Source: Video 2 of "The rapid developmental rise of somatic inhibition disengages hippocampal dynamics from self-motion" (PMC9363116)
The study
The authors use two-photon calcium imaging in non-anaesthetised mouse pups aged 5 to 12 days to follow the activity of the CA1 region of the hippocampus, and ask how it relates to the pups' own spontaneous movements as they grow.

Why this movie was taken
It is the second of three example recordings from 5-day-old (P5) pups, each centred on the onset of a twitch (a brief spontaneous movement). The cells express the calcium sensor GCaMP6s from a virus injected at birth (brighter when calcium rises), viewed through a window placed over the hippocampus the same day. Single greyscale panel, aimed at the pyramidal cell layer. A "T" in the upper-left corner marks the twitch. Per the methods, images were taken at about 9 Hz, 2 µm per pixel, field about 400 × 400 µm; playback is 2× real speed. No clock or scale bar is seen in the two frames checked; the file contains repeated frames. The pup's genotype is not stated.

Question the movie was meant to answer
Does calcium activity in the imaged CA1 cells change around a twitch, and if so how, when and where?

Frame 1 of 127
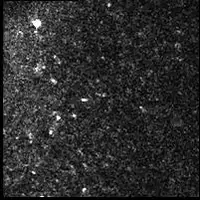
The CA1 network is quiet in this frame: most of the pyramidal layer stays near the noise floor, with no group of cells bright together and no "T" yet to mark a twitch. One compact source, about the size of a cell body, and a scatter of smaller spots stand out, mostly in one half of the field. A single frame cannot say whether these are neurons firing now or cells with high sensor expression or resting calcium, and the uneven background may reflect expression or focus.

The layer holds densely packed immature pyramidal neurons, with GABAergic interneurons in and around it. When a neuron fires a burst, calcium enters through voltage-gated channels and GCaMP6s brightens, then fades over a second or more, so the signal outlasts the spikes. Silent neurons are probably present but nearly invisible.

In newborn rodents, other work shows that twitches, common in active sleep, send sensory feedback from the muscles up to the brain, and that early sharp waves, driven largely through entorhinal cortex, often follow in CA1. Such input could recruit many cells at once, while local GABAergic neurons shape the response. The recording tests whether CA1 calcium changes around a twitch, and whether before or after it.

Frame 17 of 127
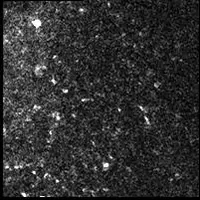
A few CA1 cells and processes become active one after another before any "T" appears, but there is no network-wide event. A handful of somata brighten separately. One ring-shaped cell appears early and has weakened by now, while others farther away rise later and are still bright. The rings fit GCaMP6s filling the cytoplasm but not the nucleus. Staggered timing suggests sparse, independent firing, probably from intrinsic bursts or local synaptic input.

Two thin processes also light up: a beaded line, then a curved segment on the far side of the field. They stay bright over several frames, consistent with calcium entering neurites during spiking. Whether they are axons or dendrites, and of which cell type, cannot be told here. A slight focus change could reveal some of them, although the landmarks hold their positions.

The brightest compact source barely changes over this interval. Its centre is at the display's ceiling and could hide a rise, so high expression, resting calcium and sustained firing all remain possible.

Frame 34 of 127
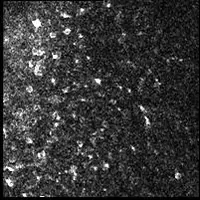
The CA1 network now shifts from scattered firing to shared recruitment. Activity first stays sparse, with one isolated soma far from the others lighting up and staying bright. Then, within a few frames, many ring-shaped somata brighten across the better-labelled half of the field, while fine processes and beads appear between them and beyond.

The cells join in steps rather than at one instant: some lead, neighbours follow, and late joiners appear as an early one starts to dim. I see no clear wavefront. This favours common synaptic input reaching many neurons, probably an early sharp wave or a locally generated burst like the giant depolarizing potentials known from neonatal slices, but calcium imaging cannot tell these apart. Differences in spike number and sensor level would also stagger the rises.

Steady landmarks, including the unchanged brightest source, argue against a focus shift as the main cause. No "T" has appeared, so this build-up precedes the marked twitch.

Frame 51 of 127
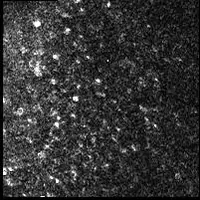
The shared CA1 event reaches its peak early in this interval and only then starts to wind down. Newly recruited somata keep joining for about a third of a second, and the cells of the burst are brightest near frame 40. Over the next 0.8 s or so their calcium falls by only about a quarter of its rise, so by now they are roughly as bright as when the interval began. Individual cells differ: several ring-shaped somata are weak or lost in noise, the isolated soma far from the others has dimmed to a faint ring, and the curved process loses most of its brightness. A slow, partial fall is what pumps, buffers and the slow release of calcium by GCaMP6s would give if firing eased soon after the peak, although some cells may still be firing.

A few cells break the trend. One soma beside the dense cluster lights up early in the interval and then weakens; another, nearer the middle of the field, rises later and stays bright; a clear ring appears only at the end. Sparse firing therefore continues without recruiting the network again. Why the burst stopped growing cannot be seen; fading input, GABAergic inhibition or spike adaptation are all possible. No "T" has appeared, so this burst rises, peaks and begins to fade before the marked twitch.

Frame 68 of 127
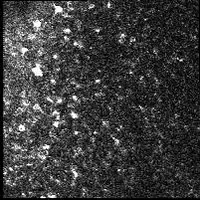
CA1 cells are recruited again, and the first of them lead the marked twitch. The earlier burst goes on fading at first. Then, in the last image before the "T" comes on, about 0.1 s ahead of it, some eight sources brighten almost together: a large cell near the field's edge flares with its short processes, having been only a faint ring, and several somata and a short process in the better-labelled half join it. The dense cluster, already active in the earlier burst, begins to climb again. Few new cells join in the first marked images. From the last marked image, about 0.2 s after onset, further somata appear one after another, including some well away from the cluster.

The leading group cannot be answering feedback from the marked onset. Its cells may be firing spontaneously or with activity linked to the motor command, or an earlier movement may have gone unmarked; 9 Hz imaging and the detection of movement onset leave the lead uncertain by about one image. The later joiners fit sensory feedback: in neonatal rats, stimulating the body evokes early sharp waves after 188 ms on average [PMC10217913]. The large cell could be an interneuron, but shape alone cannot settle that.

The field shows no sideways shift across the twitch, and the signals last, which favours calcium over movement, though a change of focus is harder to exclude. Many cells stay dim, so recruitment is still partial.

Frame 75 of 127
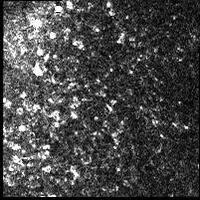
CA1 recruitment broadens after the twitch and gathers speed, so the partial response seen earlier was the start of a larger shared event. Cells join in every image of this half-second, about seven or eight new sources at a time at first, while already active cells, including the large cell and the flaring cluster, stay bright. The largest single step comes near the end, when about twice as many sources join together, some 0.7 s after the mark came on. Several round cells emerge near the large cell and cluster, rings sharpen among the lower neurons, and the diffuse glow around the better-labelled somata strengthens, suggesting calcium also rises in neurites. The sparsely labelled side joins too, mostly as beads, short processes and small sources rather than clear somata.

A continuous, accelerating rise fits synaptic input that is prolonged or repeated, probably including early sharp waves driven by the twitch; local recurrent excitation could add to it. GCaMP6s integrates spikes, so a sustained burst would also keep building the signal. Brain movement could reveal some cells, but the steady landmarks argue against it as the main cause. The network also burst before the twitch, so one trial cannot prove causation.

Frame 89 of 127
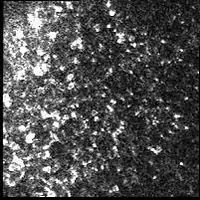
The CA1 response keeps growing well after the twitch but more slowly, levelling off toward the end, as new neurons join while most active ones hold their calcium. A soma beside the brightest compact source comes on partway through the interval. One of two adjacent ring-shaped cells brightens first and its neighbour follows several frames later. Among the lower neurons a formerly dim soma becomes one of the brightest, and late in the interval several more appear around the large cell. The sparsely labelled side takes a growing part: an arc-shaped structure thickens into a small bright group, and more point-like spots appear, probably neurites. A few early responders fade meanwhile, including one clear ring, and the large cell that led the twitch starts to dim in the second half.

Such staggered entry over a second or so suggests prolonged or repeated synaptic drive rather than one brief volley, perhaps reinforced by local recurrent excitation or by GABA, which can still depolarize some immature neurons. Slow GCaMP6s decay also lets successive responses overlap. A small focus shift could add to the late changes, but many landmarks hold steady.

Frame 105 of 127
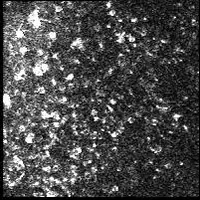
The shared CA1 response passes its peak, with many neurons now losing calcium while a smaller set stays active or joins late. In the better-labelled half, the diffuse glow thins and several somata fade. Of the two adjacent ring-shaped cells, one stays bright while the other is nearly lost, and a solid-looking soma lower down becomes a faint ring. The arc-shaped group on the sparse side also thins. This gradual, uneven decline fits the drive weakening, with GCaMP6s fading more slowly than the spiking.

Recruitment has not fully stopped. A ring-shaped soma emerges beside a dark, unlabelled patch about midway through and stays bright, and on the sparse side a short process and a few small cell-sized sources appear late. These could be delayed synaptic responses, local excitation or independent firing. Some of the change may be a small focus drift, but neighbours moving in opposite directions favour cell-specific calcium. Several of the brightest cells persist, so the network has not returned to its quiet state.

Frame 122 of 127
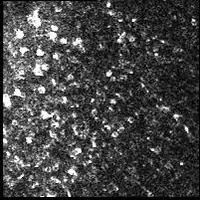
CA1 activity moves to a partly new set of neurons while the broad response to the twitch keeps draining away. Across the better-labelled half the diffuse glow thins, the arc-like cell group near the lower edge weakens and several somata shrink to faint rings, as expected when spiking has eased and calcium is being cleared.

Against that decline, one soma with a short process comes on midway, beside the bright source at the field's edge. Later, within a few frames, several others flare: two near the large cell, one above the dense cluster and another among the lower neurons. Their close timing suggests a smaller second round of shared input, probably synaptic, though chance independent firing is possible. No new "T" accompanies it, so a marked movement is not needed at this moment.

On the sparse side, segments of an oblique process become clearer. A slight focus change could contribute there, but the abrupt, cell-by-cell rises beside steady neighbours favour calcium.

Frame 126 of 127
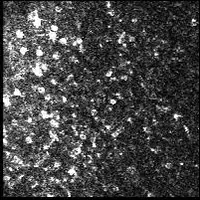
The CA1 network ends the recording still clearly active, holding its level rather than returning to rest. Over these last few frames, about a fifth of a second, the overall calcium signal is flat and far above its level before the twitch. Most bright somata near the large cell and dense cluster hold their calcium, probably the slow GCaMP6s tail, continued firing, or both. One solid-looking lower neuron dims to a ring as its cytoplasmic signal falls, and the oblique process on the sparse side breaks into weaker segments.

A few cells still seem to join: two ring-shaped somata stand out among the lower neurons, and a thin process between neighbouring sources sharpens, but too little time remains to tell lasting activity from a flicker. There is no sign of a new field-wide burst. Zigzag edges on some structures indicate slight brain movement, so small changes in processes deserve caution.

Across the movie, one burst came before the twitch, a few cells led the mark by about 0.1 s, and a broader, longer response built up after it. That fits twitch feedback acting on an already spontaneously active network, but the early leaders and the single trial mean it cannot be proved.

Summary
In P5 CA1, synaptic input and intrinsic excitability make immature neurons fire. Calcium then enters, and GCaMP6s reports it with a slow decay. The 127 frames hold 68 distinct images, so at 9 Hz the movie covers about 7.5 s; 17 frames are about 1 s.

The network starts quiet (frame 1), and a few cells fire separately by frame 17. A first shared burst begins near frame 27, peaks near frame 40 and has only partly faded by frame 57. At frame 60, one image (about 0.1 s) before the twitch mark, a large cell and several other sources brighten together. The mark is on from frame 62 to 67. Recruitment then climbs without a pause, with its largest step near frame 74, peaks near frame 92 (about 1.8 s after the mark came on), and declines slowly and unevenly. Several cells flare between frames 117 and 122. At frame 126, almost 4 s after the mark, roughly two thirds of the rise remains.

The response probably reflects, in part, sensory feedback reaching CA1, perhaps amplified locally, but calcium imaging cannot show the pathway.

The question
The movie answers this partly. Calcium activity does rise around the twitch. The rise starts just before the mark in about eight sources, and most cells join after it, over the next second or two. It is strongest in the better-labelled half, but sparse sources and processes on the other side join from about frame 70. That pattern may partly follow sensor expression.

The two companion P5 recordings behave alike: the field's signal peaks 1.2 to 1.4 s after the mark came on, and in one of them the rise also starts an image or more before the mark.

Causation is not shown. A shared burst also occurred before the twitch, and a small group flared later without a new mark. The field shows no measurable sideways drift, but a change of focus cannot be excluded, and the sensor is slow.

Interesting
1. A shared burst rises, peaks and starts to fade before the marked twitch (frames 27–57). One companion P5 recording also shows a smaller rise before its mark. It could be a spontaneous network event or a response to an unmarked movement. I am sure of the burst but not of its cause. Simultaneous muscle and entorhinal recordings and many aligned twitches would separate these.

2. The two bursts recruit largely different cells. About 39 sources switch on during the first burst and 91 after the twitch, with only about 10 in common; as a group, each set barely changes during the other event. This could mean distinct input groups or variable recruitment. My confidence is moderate, because sources still bright from the first burst could hide a second response, and a change of focus may contribute. Tracking across many events, compared with shuffled data, would test it.

3. Some cells lead the mark by about 0.1 s (frame 60). They may carry motor-related activity, fire by chance, or follow a movement too small to be marked; the lead is only one image. In neonatal rats, body stimulation evokes early sharp waves after 188 ms on average [PMC10217913], which fits the later joiners but not these leaders. Faster imaging with muscle recordings, averaged over many twitches, would decide.

4. The post-twitch activity outlasts the mark and keeps gaining cells to about frame 92. Weak early inhibition, depolarizing GABA or repeated sensory input could prolong it. I am fairly sure of the staggered entry but unsure of the mechanism. Simultaneous electrophysiology would time the spikes, and silencing labelled interneurons or entorhinal input would test the cause.

